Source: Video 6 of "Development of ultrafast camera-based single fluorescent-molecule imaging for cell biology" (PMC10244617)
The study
The authors build a very fast intensified camera able to follow single fluorescent molecules in living cells, and use it to study how lipids and receptors move in the plasma membrane. The cells are human epithelial T24 cells, observed at 37°C.

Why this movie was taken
It is part of the work on the EGF receptor (EGFR) in the basal plasma membrane, the side facing the coverslip. EGFR is fused at its cytoplasmic end to a Halo tag labelled with the dye TMR (grey spots). Left panel: no EGF. Right panel: 2.5 min after adding 10 nM EGF. Unlabelled EGFR of the cell is also present. Coloured lines are single-molecule tracks; the colours (in order purple, blue, green, orange, red, then purple again) mark successive track segments assigned by the authors' software. Recorded at 6 kHz (every 0.167 ms), 1,500 frames = 250 ms, replayed 50 times slower. The movie opens with a labelled black frame; no clock is printed. Scale bars 500 nm.

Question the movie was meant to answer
How does a single EGFR molecule move in the basal membrane, and does its movement differ with and without EGF?

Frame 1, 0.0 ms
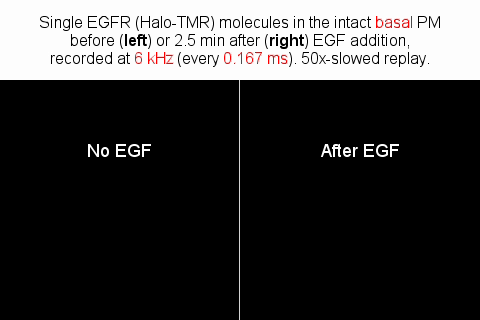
EGFR is a single-pass receptor tyrosine kinase: its outer domains bind EGF, one helix crosses the plasma membrane, and its kinase and tail reach into the cytoplasm, where the Halo-TMR tag sits. From other work, EGF binding favours dimers, the kinases phosphorylate each other's tails, and adaptors such as Grb2 dock there, leading to signalling, clustering and clathrin-mediated uptake. Some receptors form brief dimers even without EGF.

In the basal membrane the receptor diffuses through lipid lying against an actin-based membrane skeleton. In the picket-fence model, the skeleton and the transmembrane proteins anchored to it divide the membrane into compartments roughly 100 nm across; a receptor diffuses freely inside one, then occasionally hops to the next. Such stays typically last milliseconds to tens of milliseconds, so sampling every 0.167 ms should resolve them where video rate would blur them into slow diffusion. After 2.5 min of EGF, a labelled receptor may be bound to unlabelled partners and signalling proteins, which would probably make it cross boundaries less often or stop altogether.

No receptor is visible yet: both panels hold only their labels, so this frame says nothing about the receptors' state, with or without EGF.

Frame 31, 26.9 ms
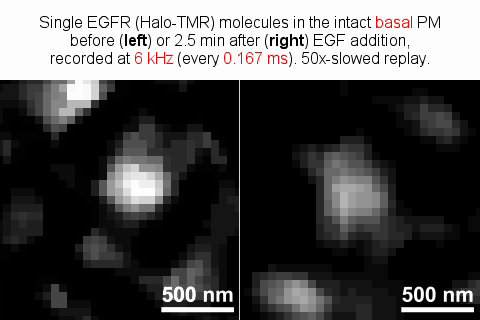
Labelled EGFR molecules are now visible in the basal membrane: one well-defined candidate lies near the middle of each field, with a second bright signal at the edge of the no-EGF field and weaker ones around both. The recording starts only here and each displayed frame covers 1 ms, so intervals between labels read about a tenth too short; stays given below are in recorded time. No track is drawn yet, so a single snapshot cannot tell whether either receptor is diffusing, confined or stopped.

The receptor itself is only about 10 nm across. Its spot spans roughly 400-500 nm because of optical blur, wider than a whole membrane compartment of about 100 nm, so hops will show only as shifts of the spot's centre. The central receptor looks dimmer and more ragged after EGF, but this says nothing about dimerization: TMR yields few photons in 0.167 ms, so brightness and outline fluctuate, and an unlabelled EGFR partner would add no light. The faintest patches may be noise rather than receptors. Any effect of EGF must therefore be read from motion.

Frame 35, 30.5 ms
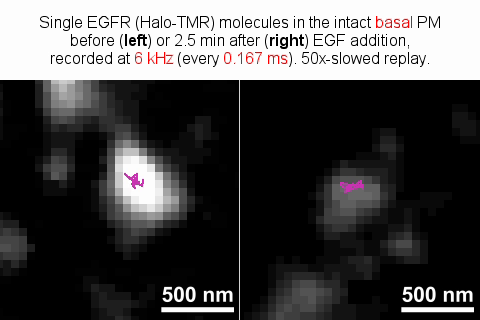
Both EGFR molecules are wandering locally in the membrane, with no jump to a new area yet. Over about 4 ms, the no-EGF receptor's track makes short excursions but folds back into a patch about 110-140 nm across; the receptor after EGF shuttles along a strip of roughly 70 by 155 nm. In the same study, a transferrin receptor in membrane stripped of its actin skeleton covers some 320 nm in this time, and one in intact membrane about 150 nm. Each EGFR is therefore probably held by its surrounding skeleton and pickets, or diffusing more slowly. Being stopped is also possible, since position errors of tens of nanometres could produce much of this scatter.

So far, EGF makes no distinguishable difference. The no-EGF spot brightens and lengthens to one side of its track, which could be photon noise, since single fixed dyes stretch in the same way, or a second labelled receptor overlapping it, and does not demonstrate a dimer.

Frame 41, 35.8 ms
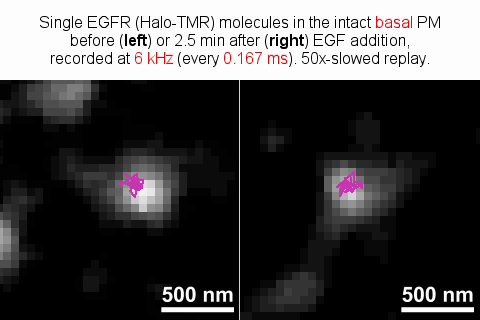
Both EGFR molecules keep revisiting the same small area of membrane, and neither has hopped. After about 10 ms of tracking, new steps mostly retrace the old ones. The no-EGF receptor makes a brief excursion around 33 ms and returns, leaving a dense core about 100-130 nm across within an overall span of about 170 nm. The receptor after EGF strays in one direction near 34 ms, then in the other, widening its track to roughly 155 by 175 nm, so the earlier strip was probably just too few steps, not a shape imposed by the membrane.

A transferrin receptor in actin-depleted membrane has covered more than 400 nm by this time in the same study. This strengthens the case for compartment confinement, but slow diffusion or binding blurred by position error remains possible. Each track is still one software segment, and EGF makes no clear difference.

The no-EGF spot rounded within 2 ms without a second receptor visibly leaving, so its earlier elongation could well have been photon noise.

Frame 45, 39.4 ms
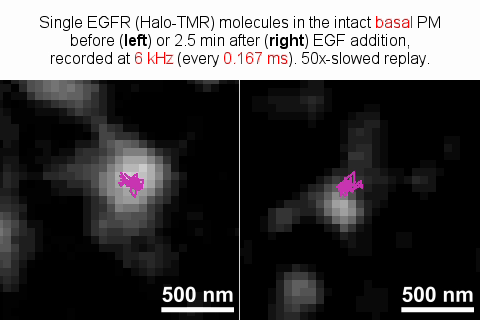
Both EGFR molecules remain held in the same patches of membrane, and neither has hopped. After about 14 ms of tracking, new steps mostly fill in ground already covered: the no-EGF receptor adds a few short excursions along one flank, and the receptor after EGF thickens its core. The overall spans stay near 170-200 nm. Slow, unconfined diffusion should keep widening a track, so this plateau favours confinement, though only weakly over 4 ms. A receptor stopped by binding and blurred by position error would plateau too.

The receptor after EGF dims around 38.5 ms, then its brightest part reappears beyond one edge of the track, roughly 100 nm away. The track does not follow it there, so this is probably photon noise in a weak spot, not a hop. The no-EGF spot also becomes lopsided and changes shape within a millisecond or two, without a separable partner. EGF still makes no clear difference.

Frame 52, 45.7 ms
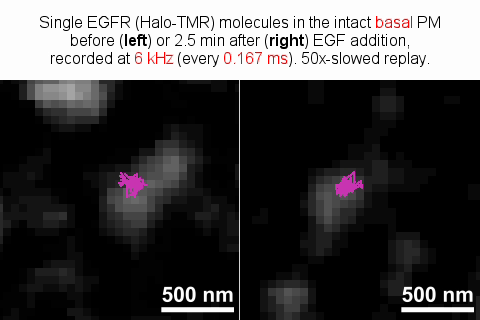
Both EGFR molecules still occupy the same patches of membrane, and neither has made a hop. The no-EGF receptor's track barely changes until about 44 ms, then gains short excursions along two flanks, reaching roughly 170 by 195 nm; the receptor after EGF adds almost nothing beyond its existing outline. This fits continued confinement, but a track that scarcely changes over dozens of possible steps may also include stretches where no position was added, so it is weaker evidence than 7 ms of free sampling would be.

The no-EGF spot is bright and compact at 43 ms, then stretches and dims into two lobes about 400 nm apart, while the track stays by the nearer one. Its light falls well below its average over the previous 20 ms, as expected if a second labelled receptor that had overlapped it is moving away or dimming. Single fixed dyes also stretch and dim, though mostly for one exposure at a time, so photon noise is less likely but not excluded, and overlap would not show a dimer. The receptor after EGF dims and brightens again, so its dye has not bleached. EGF still makes no clear difference.

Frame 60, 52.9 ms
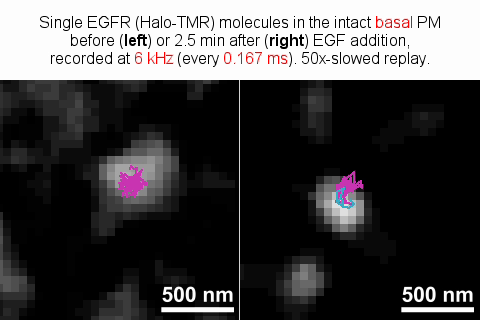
The EGFR after EGF makes the first apparent hop of the movie. After roughly 26 ms in one patch, it edges past one flank near 48 ms. By 50-51 ms the software starts a new segment there, centred about 90 nm from the old patch, and the receptor's light shifts the same way. That distance and the long stay fit passage through a gap in the skeleton-picket boundary into an adjoining compartment. The new path still touches the old patch and turns back along its edge, so a longer excursion, or position error while the spot dimmed around 52 ms, is possible; staying there would settle it.

The no-EGF receptor stays in its area, filling it in and widening it slightly to about 210 nm. The neighbouring lobe persists and then merges back with it, supporting a second labelled receptor nearby rather than a steady departure; its light could pull the fitted positions that way.

One hop after EGF shows that this receptor was not permanently stopped, but one molecule per condition cannot reveal EGF's effect.

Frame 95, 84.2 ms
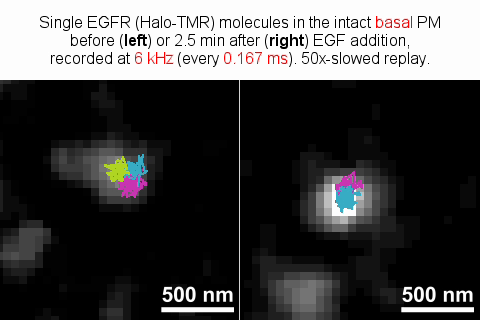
Both EGFR molecules now behave as hop diffusion predicts: long stays in patches, then shifts of about one compartment. Without EGF, after some 35 ms in its first patch, the receptor starts probing one flank near 58 ms and builds a second patch about 90 nm away. Soon after, it also makes an excursion toward the area where, by about 73 ms, it starts a third patch, about 105 nm from the second. The second stay thus lasts about 16 ms and the third at least 14 ms. Probably the skeleton fluctuates or the receptor finds a gap between pickets; brief binding at successive sites remains possible, as does a neighbour's light pulling some positions.

After EGF, the receptor has stayed about 38 ms in its second patch, which supports the earlier hop over a passing excursion, although the two patches overlap and their centres now lie only about 80 nm apart. It nearly vanishes around 64 ms, then becomes very bright by 84 ms, which may be photon fluctuation or overlap with another labelled receptor. Two hops without EGF against none after it, in 35 ms, fits slowing by EGF but is easily chance.

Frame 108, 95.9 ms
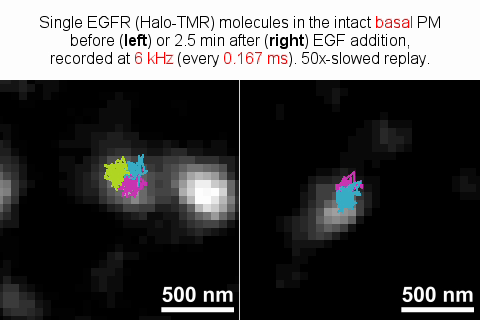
Neither EGFR molecule hops in this interval, so both are in the long-stay phase of apparent hop diffusion. Without EGF, the receptor fills in its third patch and spreads some 50 nm along the side facing its first patch, without settling beyond it. It has now stayed about 27 ms, longer than in the second patch. After EGF, the receptor steps back over the edge of its first patch by about 88-90 ms but stays in the second, now for roughly 51 ms. Such variable stays are expected if chance sets when a receptor finds a gap, though transient binding could also hold it.

By 95.9 ms a very bright signal appears about 600 nm from the no-EGF receptor, whose own dim light remains in place, so this is not its hop. It may be another labelled EGFR or a burst of detector noise. The post-EGF receptor repeatedly dims and brightens, making photon fluctuation likelier than overlap at 84 ms.

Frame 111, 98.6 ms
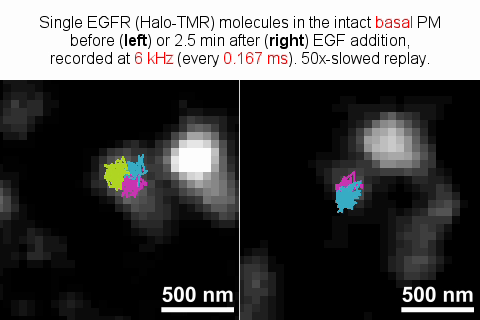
Neither tracked EGFR hops in these 3 ms: without EGF the third patch barely changes, and after EGF the second patch only fills in slightly. So short an interval is much briefer than either current stay, so it fits confinement without testing it against transient binding.

The no-EGF receptor's bright neighbour persists, then splits at about 97.7 ms into two lobes roughly 350 nm apart, after which the new one dominates. A source that lasts this long is more likely labelled EGFR than the one-off noise burst I allowed. The lobes glow together, so two receptors fluctuating in brightness are likelier than one making a long jump. Light also spreads beyond the first patch while the track stays in the third, probably from another receptor.

After EGF, the tracked receptor brightens, then almost vanishes by 98.6 ms as a bright signal appears about 500 nm away. A faint signal was already there at 95.9 ms, so this is probably a separate receptor, not a leap by the tracked one.

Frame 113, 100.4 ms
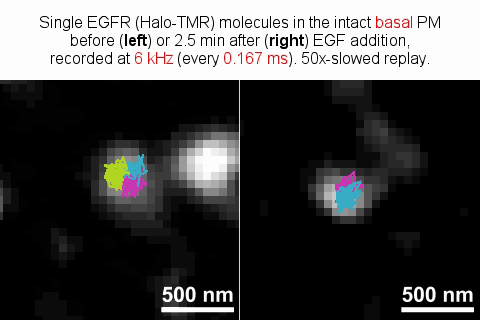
Neither tracked EGFR hops in these 2 ms, and both patches barely change. The no-EGF receptor has now stayed about 32 ms in its third patch and the post-EGF receptor about 56 ms in its second, which extends the two long stays without separating skeleton confinement from binding.

After EGF, the tracked receptor's light returns to its own patch by 99.5 ms and brightens by 100.4 ms, while the signal some 460 nm away fades to a faint streak. The dye had therefore dimmed, not bleached. Their opposite changes could suggest one receptor leaping out and back, but both glow together at 99.5 ms, so two labelled receptors with fluctuating photon counts remain likelier.

Without EGF, the bright neighbour's light shifts steadily by about 100 nm, away from the tracked receptor. It may be diffusing or hopping itself, although a changing balance between the two receptors proposed earlier could also move the peak.

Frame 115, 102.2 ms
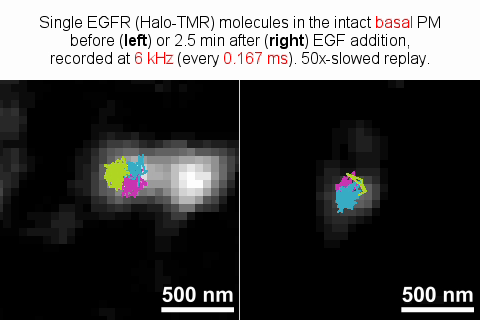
After about 56 ms in its second patch, the post-EGF EGFR makes what may be its second hop. The software starts a new segment at one flank by 101.3 ms, and by 102.2 ms it is centred roughly 120 nm from the second patch, about one compartment away. The receptor may have found another gap between skeleton-anchored pickets, or been released from a binding partner. The evidence is still thin: the receptor dims sharply, leaving few photons to locate it, and its new path runs along its first patch's edge. If it stays, both receptors will have hopped twice, weakening the earlier hint that EGF slows hopping.

Without EGF, the receptor's third patch is unchanged. Its bright neighbour shifts about 180 nm back toward it, mostly in the last 1 ms, so the earlier movement away was not a steady departure. A single receptor would need near-lipid diffusion speeds for this; changing brightness of two overlapping receptors remains possible.

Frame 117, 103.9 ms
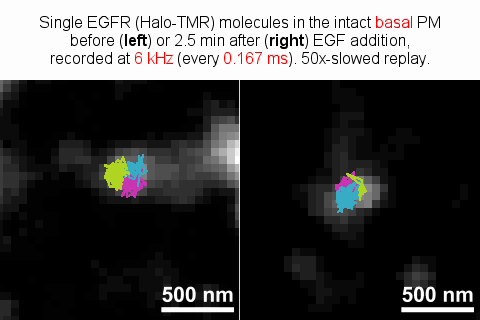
The post-EGF EGFR is staying in the area it entered around 101.3 ms, which strengthens the case for a second hop. Its new steps cluster about 110 nm from the centre of the second patch instead of retracing the first patch's edge. At 103.0 ms its light still straddles the second patch in two lobes, but by 103.9 ms the brightest part lies on the new side. The receptor has therefore probably passed into an adjoining compartment, although a stay of about 4 ms is short beside the previous 56 ms, and release from a binding partner would look the same.

Without EGF, the tracked receptor adds nothing visible to its third patch, where it has stayed about 36 ms. The bright neighbour fades as another signal rises at the field edge some 350 nm away. Both glow at 103.0 ms, so two labelled EGFR molecules with fluctuating photon counts remain likelier than one fast-moving receptor.

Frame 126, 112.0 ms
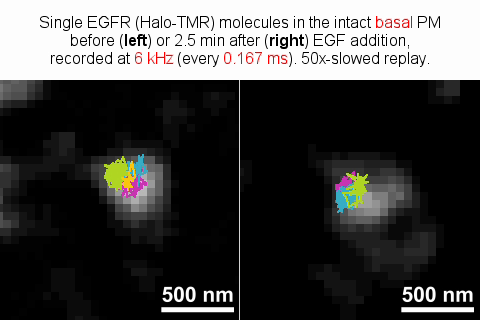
Without EGF, the receptor appears to hop for the third time, after about 41 ms in its third patch. It starts a new segment by 109.3 ms along the inner edge of the second patch, then shifts into ground shared with the first patch, about 90 nm from the third patch's centre. Re-entry into an old compartment would fit fixed skeleton boundaries, but the overlap could also reflect moving boundaries or position error. Its brightest light lies outside the new track by 112.0 ms, perhaps from another receptor.

After EGF, the receptor loops back across the second patch, then fills in the new area by 112.0 ms, with the two centres now about 80 nm apart. This roughly 13 ms stay supports the second hop, though the boundary looks leaky; near-total dimming at 106.6 ms makes some excursions unreliable.

The no-EGF receptor's bright neighbour fades by 109.3 ms, through bleaching, dimming or departure. Three apparent hops against two still cannot establish slowing by EGF.

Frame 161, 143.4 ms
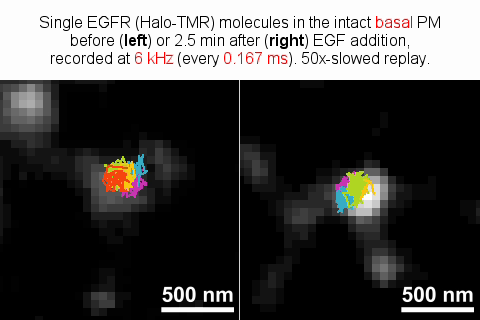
Without EGF, the receptor appears to hop back into a compartment it used before. After roughly 20 ms in its fourth patch, it starts a new segment by 127 ms, and by 143.4 ms this has filled much of the third patch's ground, some 60 nm away. Its light also moves to that side at 127 ms. Return to the same area suggests skeleton boundaries that last tens of milliseconds. However, the fourth patch came to overlap most of the ground of each of the earlier three, so my third hop is less certain: both segments could lie in one larger compartment with shifting fitted positions.

After EGF, the receptor fills in its third patch for about 45 ms, which firms up the second hop. At about 142 ms it begins a third possible hop, with a few steps centred about 70 nm away along the outer flank. The receptor is bright and its light lies on that side, but too few steps exist to show that it stays. Long stays after EGF hint at slowing, but two molecules cannot establish it.

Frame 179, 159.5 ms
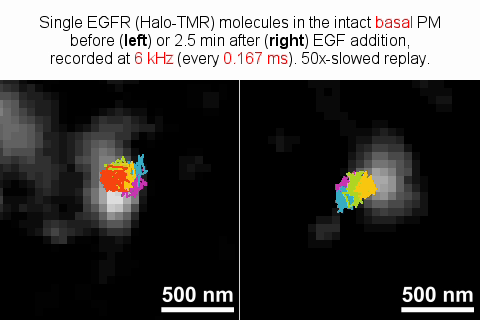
After EGF, the receptor has probably completed its third hop. The few steps that left the third patch just before 143.4 ms have filled into a compact area centred about 65-70 nm away, held for about 21 ms, so the receptor likely crossed into the adjoining compartment after roughly 45 ms. The new area partly overlaps the old one, so a shift within one leaky compartment is possible. The receptor nearly vanishes around 148.7 ms and its light lies some 130 nm beyond the track by 159.5 ms, perhaps from photon noise or an overlapping neighbour.

Without EGF, the receptor only fills in its current patch, now held for about 37 ms. Light brightens about 200 nm from that patch's centre at 159.5 ms while the track stays put, fitting a second labelled receptor better than a hop. A separate receptor, some 800 nm away, drifts toward the field edge after 151 ms.

Three apparent hops with EGF against four without, with stays of tens of milliseconds in both, weaken the hint of slowing.

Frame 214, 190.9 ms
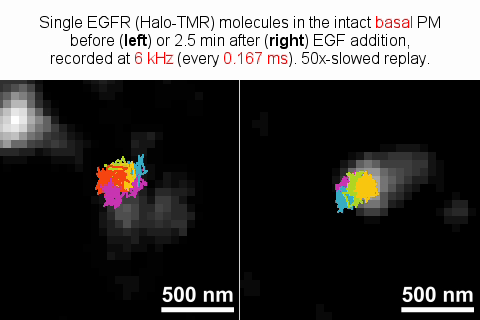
Without EGF, the receptor probably hops again, after about 53 ms in its re-entered compartment. Its new segment starts at that patch's edge by about 175 ms, extends outward by 180.1 ms, then fills an area centred about 100 nm away and holds it for some 19 ms. That pattern suggests passage through a gap in the picket boundary, partly into ground it had not used before, though release from a binding partner would look similar. Light has often been brightest on this side and still shows beyond the new patch, so a neighbour may be pulling the fitted positions; but the drawn tracks hide the light beneath them, which weakens this argument.

After EGF, the receptor only fills in its fourth patch, now held for about 56 ms, which supports the third hop. Its light spreads to different sides and returns without the track following, probably photon noise or overlap.

The separate no-EGF receptor brightens near the field edge, so its earlier drift was not a departure. Stays exceeding 50 ms now occur in both conditions, giving no clear sign of slowing by EGF.

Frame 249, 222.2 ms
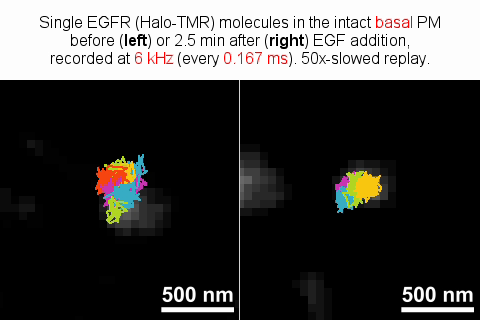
Without EGF, the receptor appears to hop twice more, its sixth and seventh hops. After about 22 ms in its last patch, it starts crossing toward the flank of its first patch by about 194 ms, then fills an area centred about 85 nm away. It stays there for another 24 ms or so. By 216 ms it heads outward, and by 222.2 ms it occupies new ground about 120 nm from that area's centre. Its light brightens on the matching side each time, but the second step passes along the patch left at about 194 ms, and a stay of some 8 ms does not yet confirm the last hop.

After EGF, the receptor keeps filling its fourth patch, now held for about 91 ms, the longest stay in the movie. Its bright light near 217 ms shows that the dye was still active. Tight skeleton confinement or binding to signalling partners could both hold it. In the same study a transferrin receptor inside a focal adhesion, without EGF, also keeps one patch for 80-90 ms, so the length of the stay alone does not point to EGF. Seven apparent hops against three revive the hint of slowing that I had played down, but one receptor per condition cannot establish it.

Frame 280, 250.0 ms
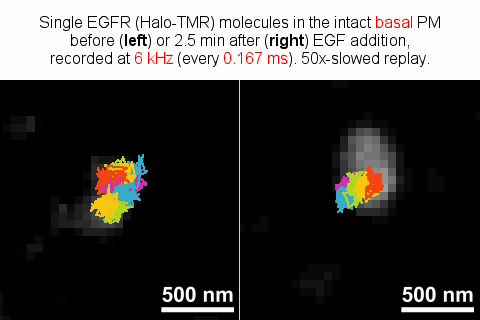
Both EGFR molecules end the movie still confined, with new segments that suggest one more shift each. Without EGF, the receptor fills the area entered near 216 ms, supporting the seventh hop. After roughly 19 ms, it starts an overlapping segment by 233 ms, then fills ground some 60 nm away; its light leans that way from 241 ms, so an eighth hop is plausible.

After EGF, the fourth stay ends near 228 ms, after about 96 ms, but the new segment lies only about 50 nm away, mostly within the old patch. This may be movement within one compartment, or positions pulled by light that repeatedly appears on one side, perhaps from another receptor.

Over 250 ms, the tracks span only about 540 nm without EGF and 400 nm with it, whereas a transferrin receptor in actin-depleted membrane of the same study covers some 800 nm in just 30 ms. Skeleton-picket confinement with occasional hops probably explains both. About eight apparent hops against three or four fits slowing by EGF-driven binding or clustering, but so small a difference in counts arises easily by chance and needs many molecules to establish.

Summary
EGFR carries signals across the membrane: EGF favours dimers, whose phosphorylated tails recruit adaptors. The actin skeleton and its anchored transmembrane pickets probably divide the membrane that the receptor diffuses through into compartments.

Both tracked receptors behaved accordingly, each wandering within drawn patches roughly 150-240 nm across, widened by position error, and occasionally shifting about 50-120 nm to another. The recording and tracking start at about 27 ms on the labels, and the 250 displayed frames then cover 250 ms, 1 ms each; stays below use that clock. The first patch held the no-EGF receptor for about 35 ms and the other for about 26 ms. Without EGF, the receptor made about eight apparent shifts: near labels 58, 73, 109, 127, 175, 194, 216 and 233 ms, with stays of about 16-53 ms. After EGF, it made three probable hops, near 51, 101 and 142 ms, and a doubtful one near 228 ms, with stays of about 26-96 ms.

By the end the tracks spanned only about 540 nm without EGF and 400 nm with it. In the same study, a transferrin receptor in actin-depleted membrane covers some 800 nm in 30 ms, while one in intact membrane stays in patches like these. Binding at successive sites could also produce this pattern.

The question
The movie answers the first half partly. A single EGFR explores a small patch, stays for tens of milliseconds, then shifts to adjoining membrane, as hop diffusion predicts. In other work, the transferrin receptor in the basal membrane of the same cell type hops between compartments of about 109 nm every 24 ms on average (PMC10244807), so EGFR's stays are of the same order. The 45.7 ms frame shows one patch per receptor; 98.6, 143.4 and 250.0 ms show adjoining patches accumulating. Fast motion inside a compartment is not directly demonstrated, because position error contributes to the scatter, the software draws the segment boundaries, and neighbouring patches often overlap by half or more.

The second half is not answered clearly. Fewer shifts (three or four against about eight), longer stays and a smaller span after EGF fit slowing. Other work supports that direction: diffusion of EGFR in CHO cells falls about 1.8-fold some 2 min after EGF (PMC6650801), ligand-bound EGFR is more confined than unliganded EGFR (PMC10170156), and oligomerization is expected to trap receptors in compartments (PMC13310572). The receptor here was not permanently stopped. But one molecule per condition cannot establish an effect: eight against four differ this much by chance about four times in ten, and two transferrin receptors without EGF in the same study make six shifts outside and three inside a focal adhesion in 250 ms. Whether this receptor had bound EGF is not shown.

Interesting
1. The no-EGF receptor apparently returned to its third patch's ground at 127-143 ms, after about 20 ms away. Boundaries may persist that long, but the patch it occupied meanwhile overlaps about 70% of the third, so both may lie in one larger compartment. Confidence: low. Test: compare return frequency with simulations, and perturb or image cortical actin.

2. After EGF, one receptor's completed stays ranged from about 26 to 96 ms. Temporary binding to signalling partners might explain the longest, but random escape from a compartment also gives variable stays, and a transferrin receptor inside a focal adhesion stays 80-90 ms without EGF. Focal adhesions are not marked here. Confidence: low. Test: collect dwell times from many receptors with a focal-adhesion marker, with kinase inhibition or an EGFR mutant lacking adaptor-docking tyrosines, and labelled EGF to identify bound receptors.

3. Other bright signals repeatedly appeared within about 200-600 nm of the tracked receptors, notably without EGF at 96-107 ms, and the no-EGF receptor's light fell to about half after its first 20 ms as a side lobe separated. Labelled receptors may share neighbouring compartments or form loose clusters, or density and photon noise may suffice, since single fixed dyes also flicker and stretch. Confidence: moderate that some are separate receptors, low for clustering. Test: two-colour tracking at lower labelling density, with randomized-position controls.

